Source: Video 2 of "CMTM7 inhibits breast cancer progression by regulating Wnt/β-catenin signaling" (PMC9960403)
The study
The authors change the level of CMTM7, a MARVEL transmembrane domain protein, in human breast cancer cell lines and test effects on growth, movement, invasion and signalling, in culture and in mice.

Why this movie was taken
It is one of a pair in a single-cell time-lapse migration assay. This one shows MCF-7 cells made to stably overexpress CMTM7 with a lentivirus; control MCF-7 cells are in a separate movie. Cells were seeded in 24-well plates and imaged once an hour for 14 h in total on a PerkinElmer Operetta CLS high-content system. There is one panel: cells appear grey to white on black. The imaging mode or any dye behind the grey signal is not stated. The system identified cell trajectories automatically; the coloured outlines, dots and lines or arrows appear to be its overlay, with colours seeming to separate individual cells rather than report a marker. No clock or scale bar is visible.

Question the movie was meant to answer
How do individual MCF-7 cells overexpressing CMTM7 move over the recording, how far and how fast?

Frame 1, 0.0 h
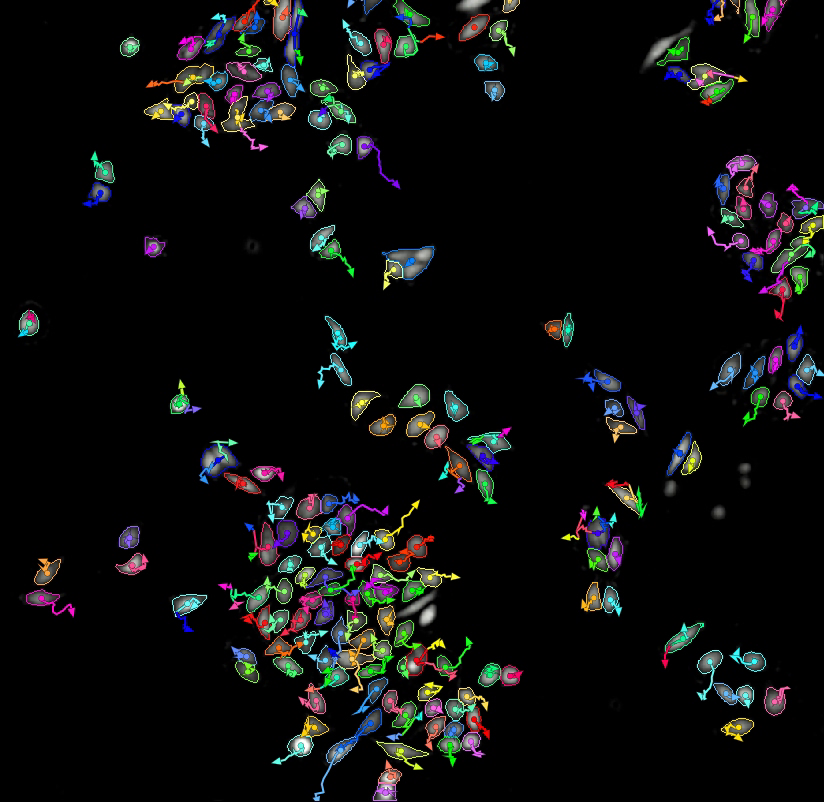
These are MCF-7 cells, a luminal breast cancer line that keeps much of its epithelial character: E-cadherin junctions usually hold the cells in islands, and single cells crawl slowly by pushing out actin-driven protrusions, gripping the substrate through integrins and contracting the rear. Here they overexpress CMTM7, a four-pass membrane protein. In other cancer cells CMTM7 has been linked to Rab5-dependent EGFR internalisation, so extra CMTM7 could plausibly alter growth-factor signals that drive motility. The movie tests movement, not that mechanism, and judging CMTM7's effect needs the control movie.

The cells are already attached and mostly grouped, with a large island, smaller clusters, and scattered pairs and singles beside open substrate. Most bodies are oval or polygonal and a few are spindle-shaped, as expected of spread cells. The dark gaps inside islands may hide thin, touching lamellae, because the signal probably picks out the thicker cell centres. A few compact, bright cells may be rounding for mitosis or poorly attached.

Tracks drawn at time zero must preview later positions. Most are short and bent, in varied directions, suggesting weakly persistent movement without a shared heading; a few run several cell lengths. Forked tracks could mean divisions or tracking splits.

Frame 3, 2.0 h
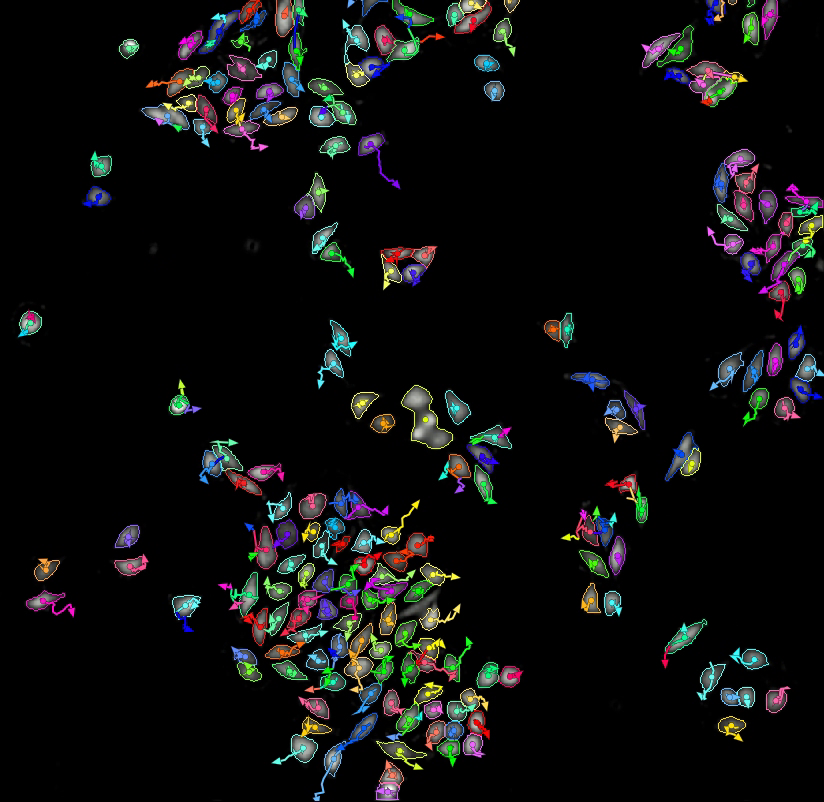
Over these two hours, the CMTM7-overexpressing cells mainly remodel in place. Most shift less than a body length, and neighbours in the islands keep their order, as expected if adhesions hold them together. The single cell with one of the longest tracks, below the upper island, has barely started along it, so its travel comes later and motility is uneven over time.

In the right-hand clusters, one spindle-shaped cell becomes compact by 1 h and is replaced by two bodies at 2 h. This fits rounding and division, although two overlapping cells separating is possible at hourly sampling. A compact, bright cell at the lower edge of the large island instead flattens and dims without visibly splitting, so it was probably spreading after weak attachment or an earlier division. An isolated small body left of centre shrinks and disappears, perhaps a dying cell or detaching debris.

In the small cluster above the large island, one outline now covers three former neighbours, a segmentation merge rather than fusion. It holds four bodies: two bright lobes lie where the elongated middle cell was at 1 h, so that cell has probably divided. Such merges would distort these cells' tracks.

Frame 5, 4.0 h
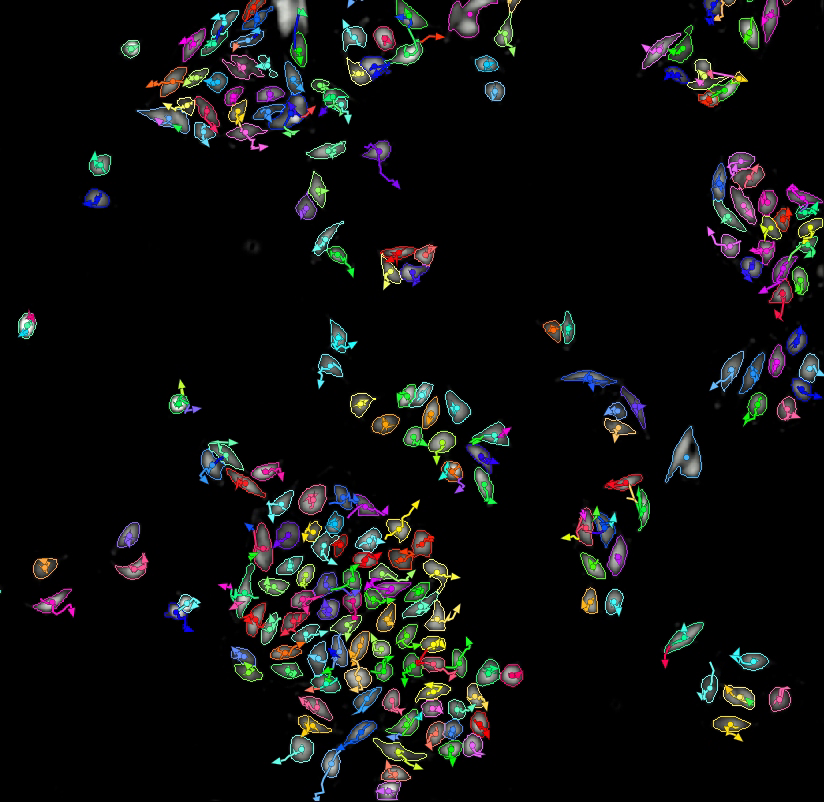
Locomotion stays slow, and the clearest activity is probably cell division. The isolated cell just left of the large island rounds up by 3 h and is two adjacent bodies by 4 h, matching its forked track. This is the expected sequence: the cell retracts its edges, stiffens its actomyosin cortex, splits, and the daughters respread. It supports reading at least some forks as divisions, and shows these CMTM7-overexpressing cells can still proliferate. A neighbour above the island's right side has become compact and bright with a fork still ahead, so it may be entering mitosis. The round, forked single cell farther left has not split in two hours, long for ordinary mitosis, so it may simply be poorly spread.

The large island largely keeps its neighbour order, and the long-track single cell has advanced only about half a body length.

The merged outline in the small cluster above the large island resolves into five bodies by 3 h, where three cells stood at 1 h. No neighbour has joined them, so two of the three have probably divided: the middle cell by 2 h, and the top cell by 3 h, which leaves two small bodies side by side.

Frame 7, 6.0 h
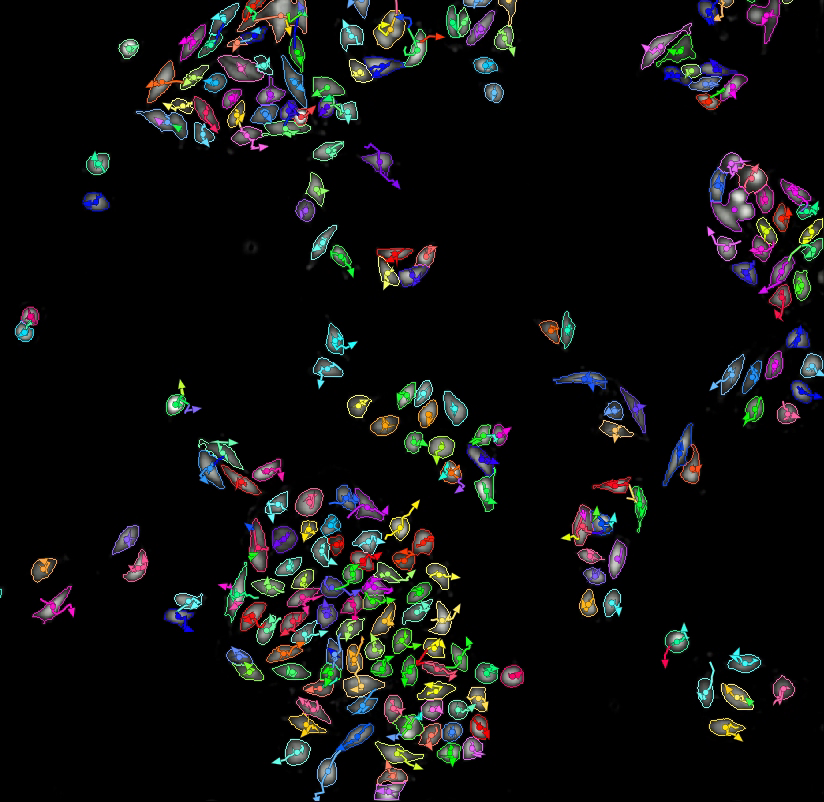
Division, more than travel, again drives the clearest rearrangements in these CMTM7-overexpressing cells. In the small cluster above the large island, one angular, spread cell becomes compact and bright by 5 h and is two smaller bodies by 6 h, so rounding and splitting take about two hours or less. The far-left single cell also resolves into two adjacent bodies by 5 h, and one cell of a pair in the right-hand group is replaced by two by 6 h, though a merged outline hides the split itself. A spindle-shaped cell at lower right has just rounded, with its track fork still ahead, so it is probably entering mitosis.

The round, forked cell left of centre remains whole, and the compact cell I suspected of entering mitosis above the island has not visibly split either; delayed mitosis or poor spreading could explain both.

Most other cells move less than a body length and islands keep their order. The long-track cell keeps creeping along its path, again by less than half a body length. Most outer cells of the large island shift slightly outward, by less than a tenth of a body length on average, so its rim may be spreading slowly onto open substrate. Daughter separation could add displacement unrelated to crawling.

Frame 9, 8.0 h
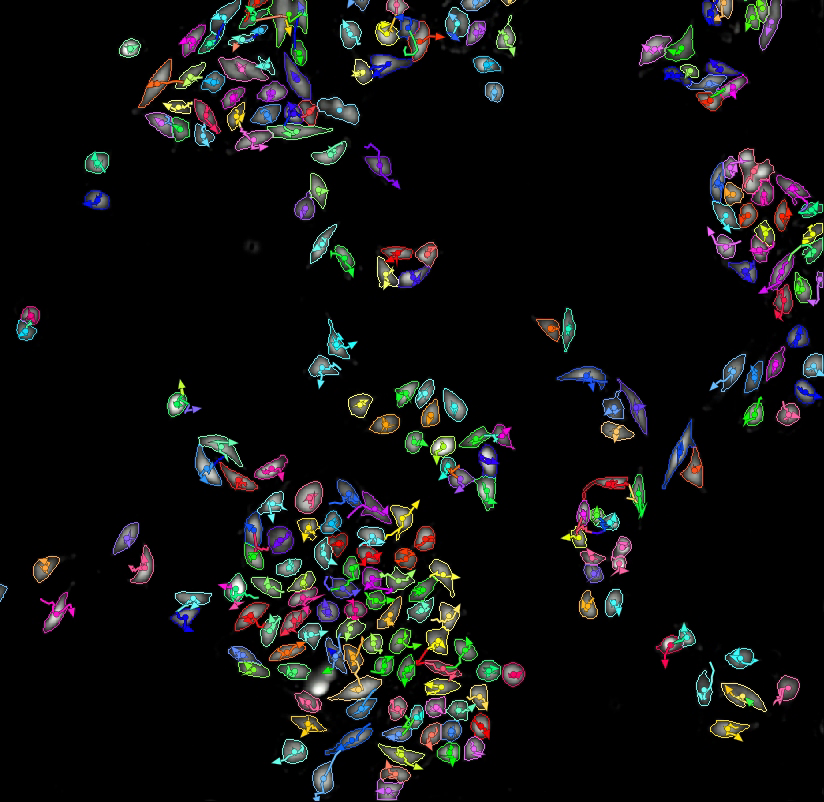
Division dominates this interval, most clearly in the small column right of the large island. There, an elongated CMTM7-overexpressing cell rounds by 7 h and is two bodies by 8 h, and two neighbours with forked tracks also appear to split by 8 h. Closely timed divisions could come from related cells, but shared ancestry is not shown. The rounded lower-right cell has also resolved into two adjacent bodies.

The compact cell above the large island that I thought might be delayed or poorly spread splits by 7 h and its daughters separate, supporting slow mitosis. The round, forked cell left of centre still has not divided. At the large island's left edge, a long cell has become compact and bright, probably rounding for mitosis.

Crawling remains minor: the long-track cell has shortened and nearly stalled. A very bright, unoutlined body inside the island may be a rounded, dying or overlapping cell; missed cells there, and a new merged outline in the upper-left island, make those tracks unreliable.

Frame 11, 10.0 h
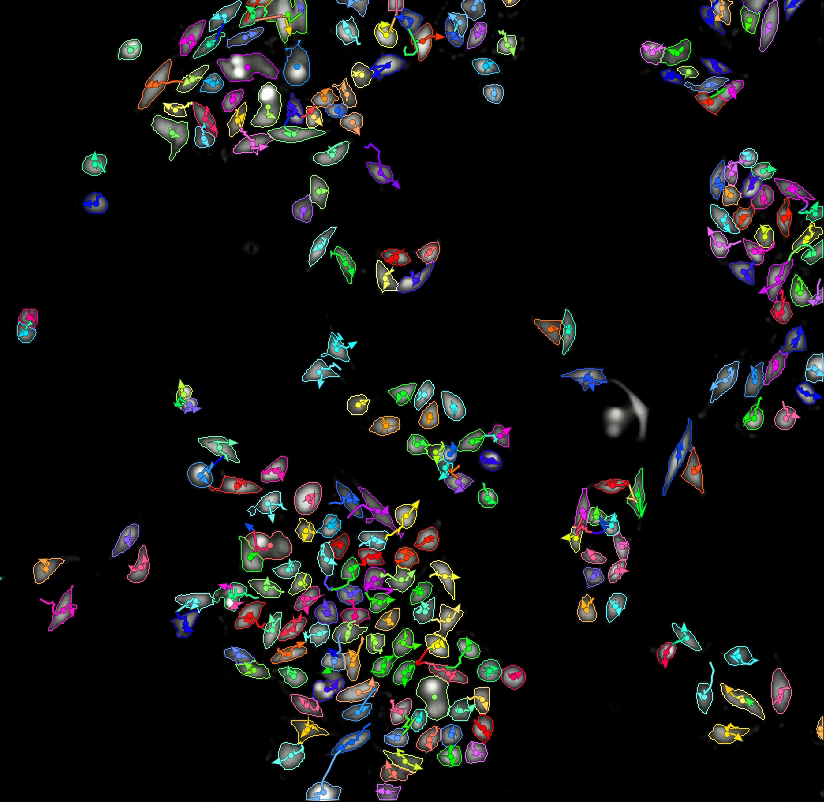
Division still accounts for the clearest changes in these CMTM7-overexpressing cells. The round cell left of centre, long whole, splits between 9 and 10 h into two small adjacent bodies. That fits a bipolar division after a prolonged mitosis, or a poorly attached cell that finally entered a normal one; apoptotic fragmentation remains possible, and respreading would tell them apart.

In the small cluster above the large island, a compact, bright cell becomes two bodies by 10 h. The cell that rounded at the large island's left edge now shows a separate bright lobe within its outline, so it is probably dividing. Several bodies replace the dumbbell-shaped outline at the upper-left island's edge, probably through division plus better separation of overlapping cells. A long cell beside the large island has just rounded, and two neighbourhoods within that island gain bright, compact bodies, probably more mitotic cells.

Most others barely move, and the long-track cell creeps on by about a third of a body length. Bright rounded cells now coincide with merged outlines, and one right-centre group loses its outlines entirely, so mitosis may be interrupting some tracks.

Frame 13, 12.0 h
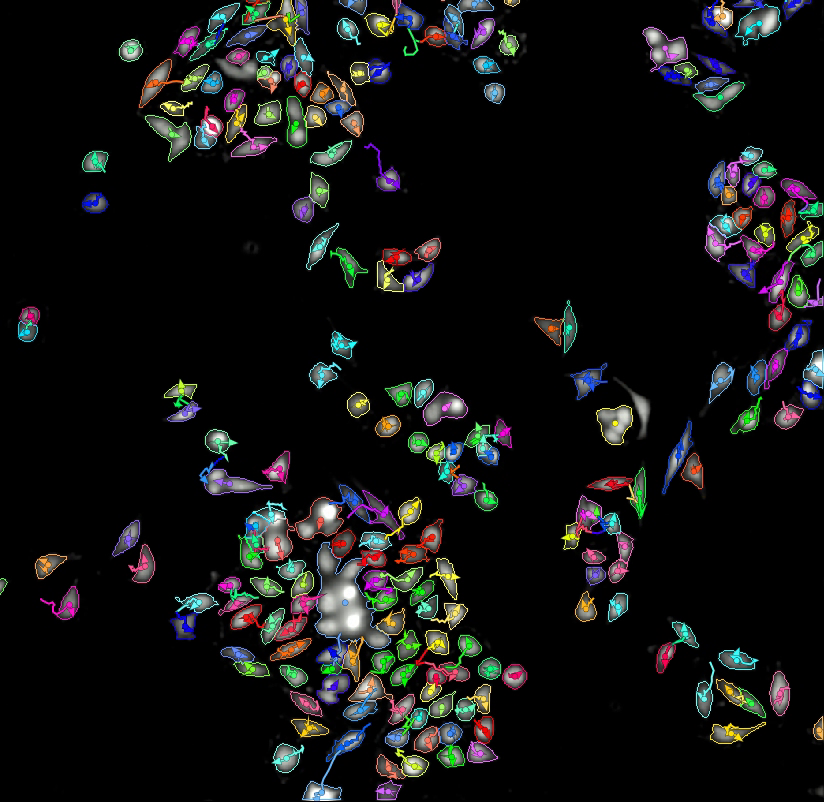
Two daughters flatten where the long-whole round cell left of centre had split, moving apart by 11 h and becoming spread and angular by 12 h. Respreading argues against apoptosis and supports a division that, however late, ended in two attached cells.

More CMTM7-overexpressing cells pass through division. The cell that had rounded at the large island's left edge is two separate bodies by 11 h. In the upper-left island, bright, compact cells give way to several smaller, dimmer ones, and a bright pair low in the large island resolves similarly. Others are probably entering mitosis: an elongated cell just above the large island rounds up by 12 h, as does one in the upper-left island.

In the large island's centre, one bright round body at 11 h becomes two by 12 h, either daughters or two cells rounding. A single outline now swallows many neighbours there, so its track says nothing about migration.

The long-track cell creeps about half a body length and compacts, while most others hold position.

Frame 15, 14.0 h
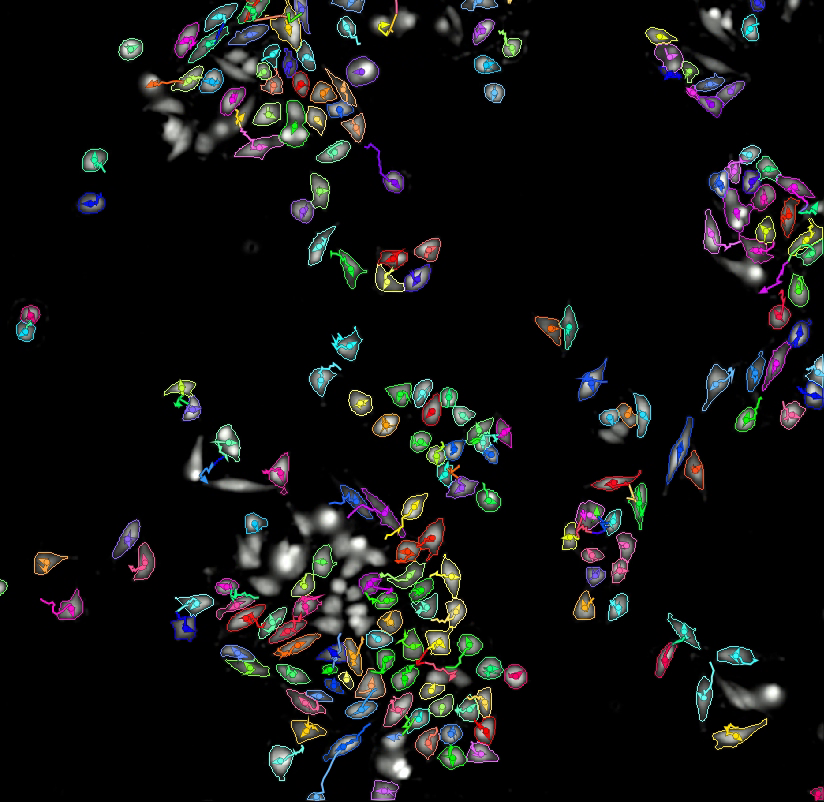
Division continues to reshape these CMTM7-overexpressing cells more than crawling does. In the large island's centre, the two bright bodies give way to a cluster of smaller, dimmer ones by 14 h, as expected if mitotic cells split and their daughters respread, although overlapping cells coming apart may add to the count. The bright cell in the small cluster above the island's right side becomes two bodies by 13 h, and the single cell left of it appears double by 14 h. A spindle-shaped cell in the lower-right group has rounded, probably entering mitosis.

The long-track cell barely moves, ending about two body lengths from its start after 14 h. Most others stay near their original neighbours, consistent with slow, weakly persistent motility and probably junctional restraint. Many crowded cells now lack outlines, so the final measurements may under-represent dividing cells. Whether CMTM7 slows migration still requires the control movie.

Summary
MCF-7 cells crawl by cycles of protrusion, integrin grip and rear contraction, while epithelial junctions usually restrain grouped neighbours. In this movie, the CMTM7-overexpressing cells stay attached and mostly reshape in place, and islands largely keep their arrangement. Crawling is slow and uneven: the long-track single cell below the upper island barely starts by 2 h, advances intermittently, and ends about two body lengths away at 14 h. Cells near the rim of the large island tend to shift outward, so it spreads slowly onto open substrate.

Division reshapes the groups more. In the small cluster above the large island, three cells become five by 3 h, and others there split by 6 h and later. An isolated cell left of the large island rounds by 3 h and is two bodies by 4 h, and a column to the island's right probably has several divisions by 8 h. Daughters often flatten and edge apart, which adds displacement without much crawling. A round cell left of centre stays whole until 9 h, splits in two by 10 h, and leaves two spread daughters by 12 h. By 14 h, crowded island centres hold many bright or overlapping cells that the tracker has lost.

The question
The movie answers this partly. Among about 80 cells that could be followed for all 14 h, the median net shift is about 0.65 body length, and about four in five stay within one body length. Their paths share no common heading and add up to about 0.11 body length per hour. The farthest movers cover about two body lengths: the long-track cell and a cell leaving the large island's upper edge. A cell at that island's lower edge goes a similar distance and reaches the edge of the field by 10 h. Without a scale bar, I cannot give speeds in micrometres.

In the control movie, measured the same way, the median net shift is also about 0.65 body length, but the hourly path is slightly longer, about 0.13 body length. That small difference could mean CMTM7 slows crawling a little, but the control field is denser, each condition has one field, and dividing cells often drop out of the tracking. Late bright cells also increase in the control, so they are not specific to CMTM7.

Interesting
1. One cell stays round for at least 9 h before dividing. This could be spindle-checkpoint delay, or poor adhesion before a normal mitosis. I am fairly sure of the division and unsure of the cause. Labelled histone and tubulin, imaged every few minutes in control and CMTM7 cells, would distinguish them.

2. The far-left daughters remain compact and touching from 5 to 14 h, whereas the lower-right pair, separate by 8 h, has spread and elongated by 14 h. Delayed abscission, strong sister junctions or weak substrate adhesion could explain this. The contrast is clear, but it rests on two pairs. Midbody and E-cadherin imaging, with staining for focal adhesions, would test it.

3. A single cell left of the upper island, with no visible neighbour, hardly moves in 14 h. It is not alone: cells in sparse areas have shorter hourly paths than crowded ones here, but not in the control. Junctions therefore cannot be the only restraint. Low intrinsic motility, poor spreading or quiescence are possible, and in the crowd, pushing by dividing neighbours may add movement. The pattern rests on about 15 to 20 sparse cells in one field. Sparse plating on different matrices, with and without EGF and in both lines, would help.

